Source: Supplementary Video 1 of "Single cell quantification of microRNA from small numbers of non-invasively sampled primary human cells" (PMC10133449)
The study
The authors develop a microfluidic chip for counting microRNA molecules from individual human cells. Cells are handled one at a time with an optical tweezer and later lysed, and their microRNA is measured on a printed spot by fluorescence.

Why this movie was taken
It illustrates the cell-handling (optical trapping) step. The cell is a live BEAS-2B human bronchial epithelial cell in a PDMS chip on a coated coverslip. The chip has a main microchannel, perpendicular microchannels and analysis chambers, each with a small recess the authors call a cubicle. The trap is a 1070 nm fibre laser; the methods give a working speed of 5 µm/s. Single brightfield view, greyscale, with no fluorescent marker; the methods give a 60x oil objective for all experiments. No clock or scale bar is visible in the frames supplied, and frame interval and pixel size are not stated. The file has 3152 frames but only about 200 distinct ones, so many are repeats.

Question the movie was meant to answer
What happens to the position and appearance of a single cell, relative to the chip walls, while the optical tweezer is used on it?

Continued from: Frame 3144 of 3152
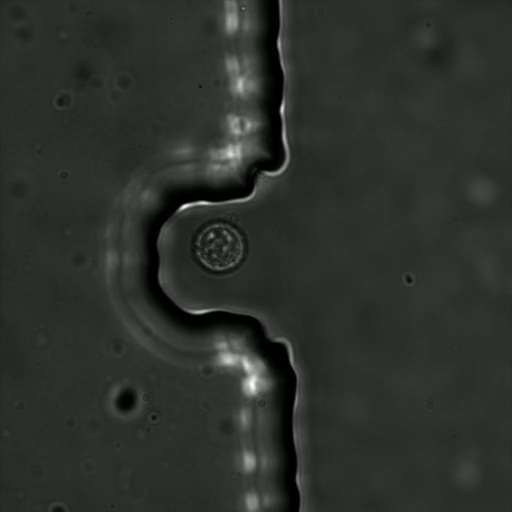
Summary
A detached BEAS-2B epithelial cell is round, probably because cortical tension acts without anchorage, and its high refractive index lets a focused beam hold it. The cell starts free in a side channel (frame 1) and appears to be under tow by frame 407. It then keeps nearly the same place in the field while the walls slide past, as expected if the stage moves the chip around a fixed trap. The cell passes a wall flap (631-1030), enters the analysis chamber (1877), gathers and sheds debris (2066-2311), pauses (2500-2514), reaches the cubicle mouth (2913) and ends inside it (3144), having travelled more than 40 of its own diameters. Optical force probably balanced viscous drag throughout: the pace rose in steps, the cell settled farther back with each step, from just under a tenth to about a fifth of its diameter, and it shifted forward when the stage stopped. Nearby particles moved partly with the cell while distant ones mostly tracked the walls, which argues against strong flow. In the chamber the cell turned in the plane as its path changed direction, carrying an attached particle cluster and its granules round together. It stayed round and unblebbed.

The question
The cell moves from the side channel (frame 1), across the chamber threshold (1877) and through the chamber (2311), into the cubicle (3144). The movie answers clearly for position relative to the walls. It answers only partly for appearance: the cell keeps a similar size and a smooth round outline, without visible spreading, blebs or wall adhesion, while its granule pattern rotates and its contrast varies with illumination and probably height. The trap itself is invisible, so its role is inferred from the cell outrunning the particles, from its speed-dependent lag and from its steered, stop-and-go route. Viability, leakage and microRNA retention are not tested, nor are release and lysis shown; nothing here resembles the large bubbles that follow the pulse in the paper's lysis video. New images come at nearly even spacing among the repeats, so relative speeds are usable, but absolute speed is unknown.

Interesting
1. A particle cluster slips past the cell at first (547-631), then stays on its rim to the end, even at rest (2500-2514) and while the cell turns. A second particle joins by 2066, slides along the rim and is shed by 2311. The membrane or glycocalyx may bind some debris more firmly than other debris, and carried material could add foreign RNA. Attachment of the first is likely; its identity is unknown. Test with membrane and RNA dyes, stepped tow speeds, trap-off controls and microRNA assays of debris alone.

2. The cell behaves like a weathervane. Granules and cluster turn together by nearly 30 degrees when the cell veers (1877-2066), turn back by about 26 degrees when the path straightens (2115-2311), and turn again on the way into the cubicle (2514-3144). Whole-cell turning is well supported; its cause is not. Drag on the attached cluster is the simplest explanation, but optical torque on an uneven cell or a heavy nucleus off centre could do the same. Test by towing cells with and without an attached bead, reversing direction, and rotating the trap polarisation.

3. The cell shows no blebs or spreading after long transport. Its cortex probably tolerates the load, but silent stress is possible; confidence is moderate for shape only. Reported heating in infrared traps in water is about 10 °C per watt of trapping power [PMC5712812], and toxic near-infrared doses in other cells act through ATF-4 and endoplasmic reticulum stress [PMC4450753]. Test with dye exclusion, calcium, heat-shock and ATF-4 reporters, and microRNA counts in trapped and untrapped cells.

